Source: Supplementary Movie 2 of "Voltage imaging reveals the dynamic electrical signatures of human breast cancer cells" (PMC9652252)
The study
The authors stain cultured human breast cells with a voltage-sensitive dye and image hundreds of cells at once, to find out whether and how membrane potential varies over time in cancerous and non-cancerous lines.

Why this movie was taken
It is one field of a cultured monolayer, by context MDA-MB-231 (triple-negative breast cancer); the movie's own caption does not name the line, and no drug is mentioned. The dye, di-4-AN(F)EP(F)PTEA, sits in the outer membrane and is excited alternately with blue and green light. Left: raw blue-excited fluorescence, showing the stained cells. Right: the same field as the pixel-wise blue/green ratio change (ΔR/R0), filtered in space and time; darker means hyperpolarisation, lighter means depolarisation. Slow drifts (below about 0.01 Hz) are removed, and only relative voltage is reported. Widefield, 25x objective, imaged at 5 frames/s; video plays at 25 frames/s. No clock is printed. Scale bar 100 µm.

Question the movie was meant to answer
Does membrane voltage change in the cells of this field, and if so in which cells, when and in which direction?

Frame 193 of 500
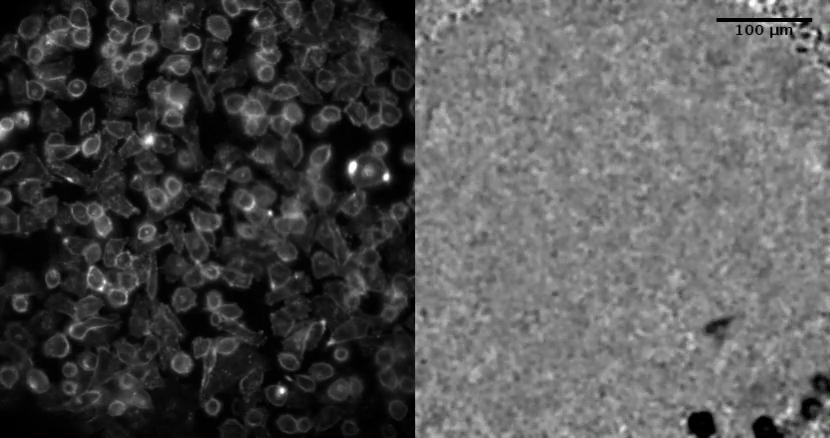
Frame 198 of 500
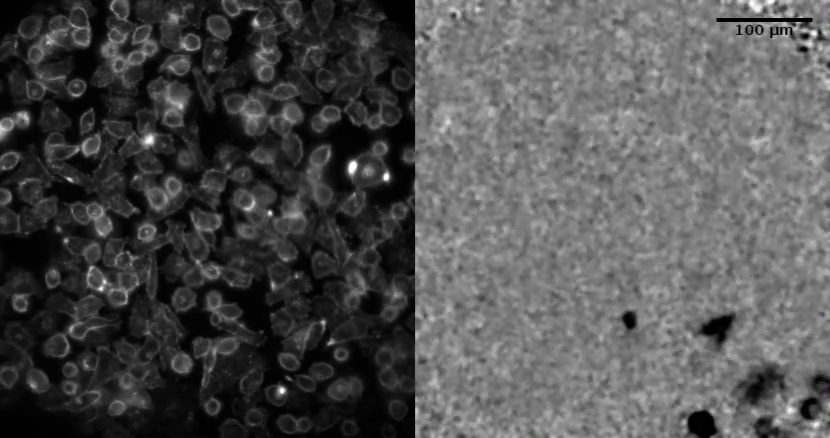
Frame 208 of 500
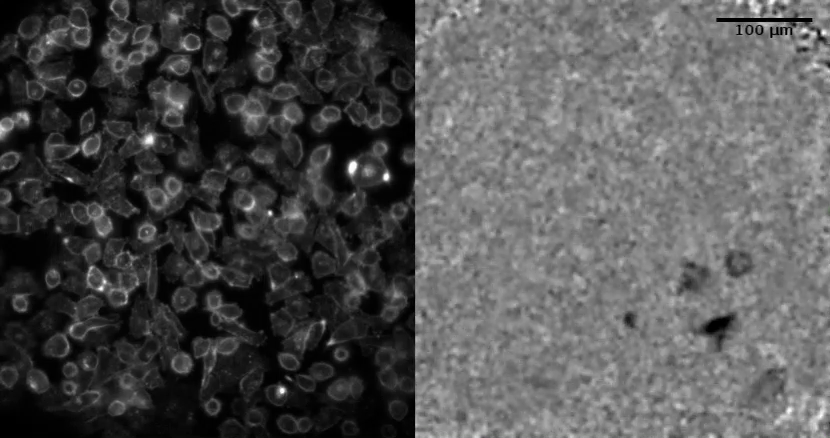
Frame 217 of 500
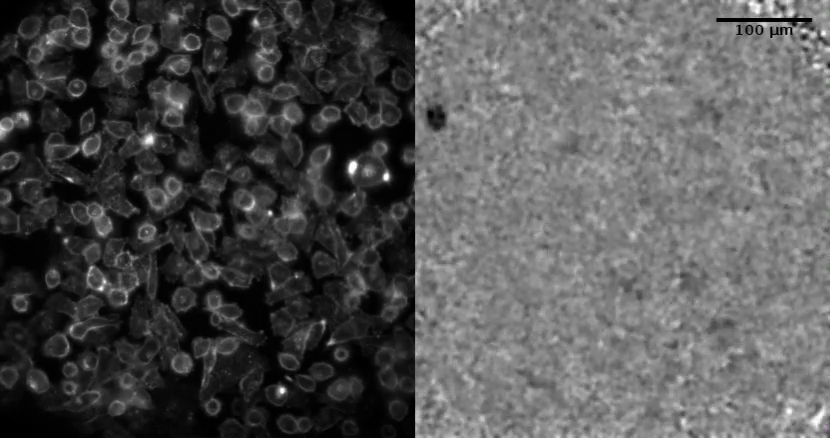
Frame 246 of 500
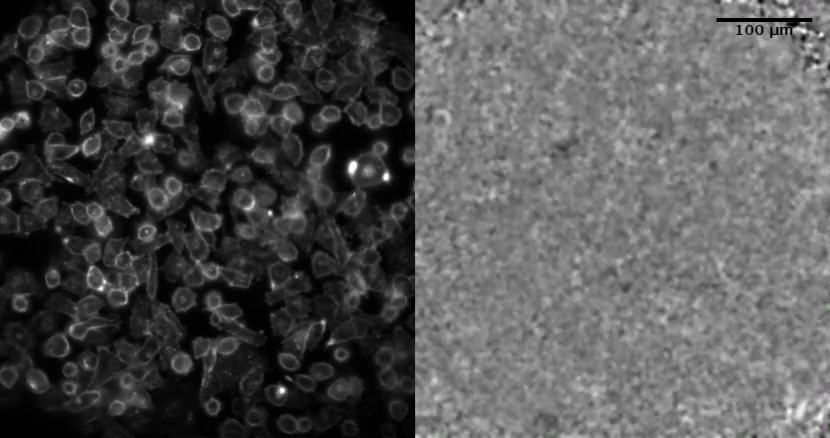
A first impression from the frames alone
A sparse hyperpolarising wave travels without clear slowing and skips most cells. The movie shows about ten lower-right cells going negative in sequence. My notes put the ring-shaped cell about 175 µm from the first responder and about 4 s later, and the upper-cluster cell another 165 µm and 3.5 s further on, so the pace is similar in both halves (about 45-50 µm/s). Signal diffusing from one early point should slow with distance. A steady pace suggests relayed release, a regenerative Ca2+ signal running partly through electrically silent cells, or carriage by moving medium. Silent cells may carry the signal chemically but lack enough K+ channels to show it. The mechanism is a guess, and few cells define the pace.

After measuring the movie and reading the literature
Sparse voltage wave, already reported; pace unresolved
In one movie, eleven cells in a field of breast cancer cells briefly swing to negative voltage in sequence, a wave the paper already reports; the movie appears to skip every other frame, so the speed is about 25 rather than 50 micrometres per second, and too few cells respond to tell whether the wave slows.

The mechanism cannot be tested here: there is no Ca2+ signal, blocker or flow control for this wave.

What is seen is solid. Between frames 181 and 238, 11 cells briefly turn negative in sequence, from the lower-right border to near the top. The dips fill cell outlines, stand 5-33 SD deep, and keep an order that shuffling almost never gives (p=0.0002). None of 76 detected non-responders shows a clear dip, although the 15 nearest lean slightly negative (1.7 SD), and dips under a tenth of a responder's depth would be missed.

The wave is already published. The paper's Fig. 10 plots nine of these cells with a straight-line fit of 27 µm/s, and says it was seen once. It did not appear in the one other movie.

The reader's 45-50 µm/s is about twice too fast. Fig. 10b gives 0.43 s per movie frame (9 of 9 cells, r=0.999), and the temporal grain of the noise fits a movie with every second frame dropped. The corrected speed is about 25 µm/s.

The steady pace is not established. The reader's two legs swap rank with the timing rule, and the far/near slowness ratio spans 0.4 to 6.5 by onset. Only 2 of 11 cells lie beyond 200 µm. A constant-speed circle and a diffusive law with a free source fit about equally (R2 0.89 and 0.88), and without cell 7 the diffusive fit narrowly beats even a plane (midpoints). A plane fit also mispredicts each far cell by 1.5-3.7 s when that cell is left out.

Two measurements do constrain the cause. The upper-left cell, 478 µm away, peaks before the upper cell at 338 µm, and the best front heads almost straight up, so the first visible cell is probably not the centre. And one cell's burst, with assumed ATP values, never reaches all 11 cells or reaches them badly out of time.

That leaves cell-to-cell relay (0.35), a large off-field source (0.2) and moving medium (0.2). Relay has indirect support: KCa blockers cut such events about fivefold in these cultures, and chemical Ca2+ waves run at 9-23 µm/s in astrocytes and depend on ATP in A549 cells.

Verdict: the sequence is real and already in the paper; the speed was mis-scaled; steadiness and mechanism cannot be told from one wave of 11 cells.

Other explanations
(1) Diffusion from a large or extended source outside the field, 0.2: not excluded. Free-source r-squared fits reach R2 0.88-0.92, level with circles at 0.89-0.91. A 3D burst of free amount fits at 1.3-1.7 s rms against 0.9-1.2 s for the plane. Against: the best source sits at the search-grid edge and its dose is far above one cell's content (inference).
(2) Moving medium carrying an agonist, 0.2: for, a near-straight front. Temperature was held by an open-loop water perfusion system or a heated chamber, but flow over these cells is not stated. Against: no field drift, which does not measure medium flow.
(3) Single-cell burst diffusing in the field, 0.08: distance squared from cell 0 has leave-one-out error 5.7-5.8 s, against 3.0 linear and 1.7 plane. With assumed D=350 µm2/s and 10 fmol, thresholds of 0.1-1 µM never reach all 11 cells; 10 nM gives 3.5-3.8 s rms with a free source; 100 fmol gives 2.6-2.8 s. The constants are assumed, not measured.
(4) Coincident independent blinks, 0.02 (permutation). Counting against a pure wave: cells in other fields blink in synchrony (Fig. 9).
(5) Artefact, dust or focus, 0.03: events keep cell outlines and are sequential. The check that could have confirmed it independently, a drop in the raw blue panel, found none in 11 of 11 cells; the nearest four trend slightly up, within about 1.2 null SD, so it is uninformative.

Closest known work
PMC9652252 (source, opened): nearest. Same wave, nine of the same cells, same speed. What is left as new is small: the movie's time base is probably twice that stated, two weak responders, and the demonstration that the pace cannot separate relay from diffusion.
PMC7204841 (opened): MDA-MB-231 on large electrodes; a signal read as a travelling wave at hundreds of µm/s, abolished by EGTA. Same line, far higher inferred speed, not imaged.
PMC2857883 (opened): scrape-induced, ATP-dependent Ca2+ waves in A549, also PC3; gap-junction independent in A549. A chemical relay of similar kind, but Ca2+ and injury-triggered.
PMC5640625 (opened): astrocyte Ca2+ wave, 22.6 µm/s proximal and 9.3 µm/s distal by ATP diffusion. Similar speed, with slowing.
PMC12071985 (opened): MDA-MB-231 cells raise Ca2+ to 10 µM ATP, with low P2Y2; no wave.
PMC12153901 (abstract only): review.

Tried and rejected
Raw blue panel as independent check: no drop beyond noise in 11 of 11. Silent-cell stack at the predicted arrival: null, with weak sensitivity. Slowing by a quadratic: range too wide. Later events as a tail: (150,147) is under 1 SD; (136,423) fires repeatedly at frames 148, 237, 277 and 332. Border events: edge noise. A plane front is not clearly needed over a one-axis upward front: leave-one-out 1.7 against 1.4-1.5 s.

